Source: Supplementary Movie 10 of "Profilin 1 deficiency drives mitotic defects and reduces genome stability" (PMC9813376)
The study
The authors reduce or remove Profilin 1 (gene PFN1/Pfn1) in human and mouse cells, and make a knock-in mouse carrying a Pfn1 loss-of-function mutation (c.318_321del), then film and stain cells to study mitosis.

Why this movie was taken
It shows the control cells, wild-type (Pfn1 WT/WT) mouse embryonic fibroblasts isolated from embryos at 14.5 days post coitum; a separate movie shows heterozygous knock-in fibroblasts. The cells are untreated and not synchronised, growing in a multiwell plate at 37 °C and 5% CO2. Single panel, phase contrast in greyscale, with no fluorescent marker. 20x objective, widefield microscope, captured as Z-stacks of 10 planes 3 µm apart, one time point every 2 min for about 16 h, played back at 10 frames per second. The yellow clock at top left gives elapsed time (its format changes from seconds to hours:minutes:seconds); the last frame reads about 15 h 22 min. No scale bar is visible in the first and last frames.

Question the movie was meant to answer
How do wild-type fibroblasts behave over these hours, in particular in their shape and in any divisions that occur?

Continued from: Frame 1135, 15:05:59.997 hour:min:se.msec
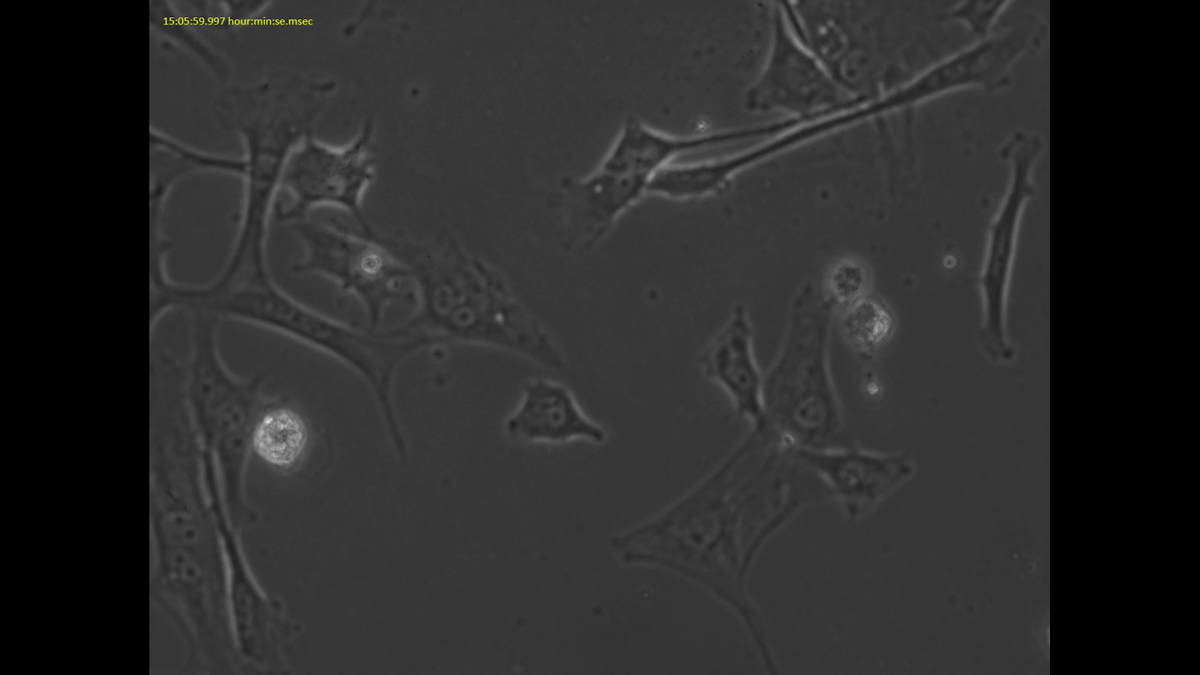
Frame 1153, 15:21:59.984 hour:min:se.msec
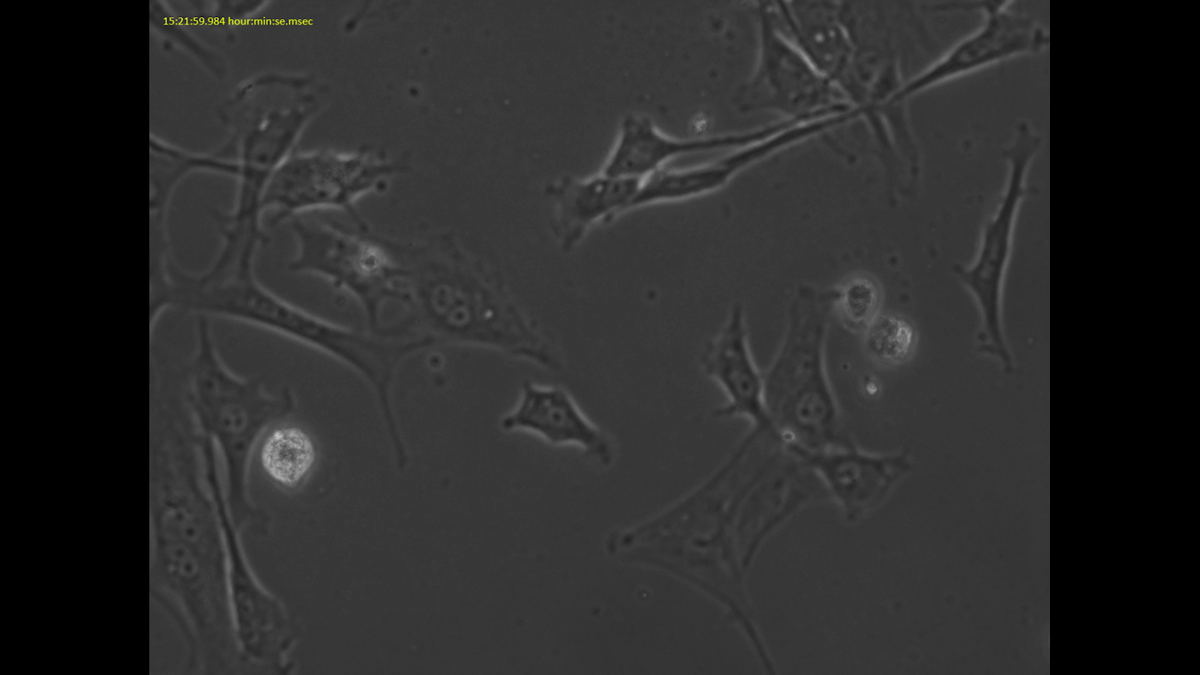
The many-armed fibroblast turns its collapse into renewed protrusion, confirming that it was retracting rather than rounding for mitosis. Short spikes push from its free side by 15:12, a forked arm forms by 15:16 to 15:18, and by 15:22 the body has lengthened along this new axis. Probably, Rac-driven, profilin-supplied actin assembly resumed once tension fell. Its narrow upper-left neighbour broadens its far end into a ruffled lamella with bright vesicles, possibly macropinosomes.

The rightmost spindle regrows a side arm from about 15:12, so its single axis was temporary. The central migrant lengthens its new point but keeps several corners.

The bright granular cell now stays beside a spread neighbour, so it has probably lodged there, still round and unspread. The apoptotic pair shifts together again.

No attached cell visibly divides. The film closes with these wild-type cells mostly spread and motile, their clearest divisions having ended in cleavage and prompt re-spreading.

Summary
Wild-type fibroblasts couple actin-driven protrusion to myosin-driven rear retraction, and probably redirect the same machinery to rounding and cleavage in mitosis. Profilin 1 presumably supplies the actin, but phase contrast shows only shape, nuclei and nucleoli. For the first two hours the cells were spread and motile. Between about 2:14 and 5:20 six cells clearly divided inside the field, becoming two bodies by about 2:30, 2:46, 3:14, 4:32, 5:14 and 5:18. Their daughters usually began flattening within 6 to 20 min, several after brief blebbing. A seventh, the teardrop cell, rounded, blebbed and constricted into two lobes (5:36 to 5:56) but ended as one cell, in which two nuclei are clear from 12:24; its cytokinesis probably failed. From 6:02 to 7:12 one spindle-shaped cell blebbed, fragmented its processes and rounded, probably by apoptosis; it never re-spread. Afterwards the culture was mostly migratory, with tails stretching, releasing and recoiling. Divisions at the left edge (2:50 to 3:16, about 5:04, and 11:10 to 13:02) and top edge (about 3:06 and 13:54 to 14:58) are probable but partly hidden. A small lower-cluster cell rounded after 11:14, never divided and detached, so it probably died. At 15:22 most cells were spread.

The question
The movie answers this partly. Interphase behaviour is clear: cells alternate between spindle, stellate, fan and broad shapes (0:00, 8:26, 13:02, 15:22). The six clear divisions each gave two daughters that re-attached, best seen at 2:14 to 2:56, 3:12 to 3:46, 4:02 to 4:32, 4:56 to 5:46 and 5:04 to 6:02. From thickening or rounding to two bodies took about 15 to 30 min, and the furrow itself closed within about 2 to 6 min. Wild-type division was not perfect: the teardrop cell very probably became binucleate, and its broad neighbour held two nuclei from before 3:00 until the end. The undivided sphere (11:40 to 14:58) could have been an arrested mitosis, but was small for a mitotic cell. Chromosome segregation, spindles and final abscission cannot be judged. In the companion heterozygous movie at least one cell stays round for over three hours, longer than any mitosis here. One cell in another field cannot establish an effect of Profilin 1, and few cells divided here.

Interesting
1. A wild-type cell probably failed cytokinesis (5:36 to 6:02; two nuclei from 12:24). The two nuclei are clear; furrow regression is likely, since no sister appeared, though nuclei were not followed through mitosis. Other mouse embryonic fibroblast cultures also accumulate binucleate cells, mostly by cytokinesis failure (PMC13147676), so a mutant must be compared with a baseline that is not zero. Scoring failures per mitosis with a DNA and membrane marker, at matched passage, would measure it.

2. Some cells stayed elongated or angular until cleavage (2:14 to 2:30, 3:12, 5:10), suggesting that retained adhesions limit mitotic rounding. The shapes are clear; the cause is moderately likely. Filming paxillin, F-actin and chromosomes together, on substrates of different adhesiveness, would test it.

3. All clear divisions, and the failed one, fell within about four hours of an unsynchronised culture. Chance is quite possible; otherwise, plating or a medium change could have partly aligned cell cycles, or imaging stress could have slowed later entry. Confidence is low. Many fields, a FUCCI reporter and different light doses would separate these.

4. Long-held processes recoiled within minutes (11:24 to 11:28, 15:04 to 15:06), and new protrusions followed, within minutes in the second cell (15:12 to 15:22). Released tension may permit repolarisation. The recoil is certain, the causal link speculative. Laser-cutting tails while recording traction and Rac activity, with and without myosin inhibition, would test it.

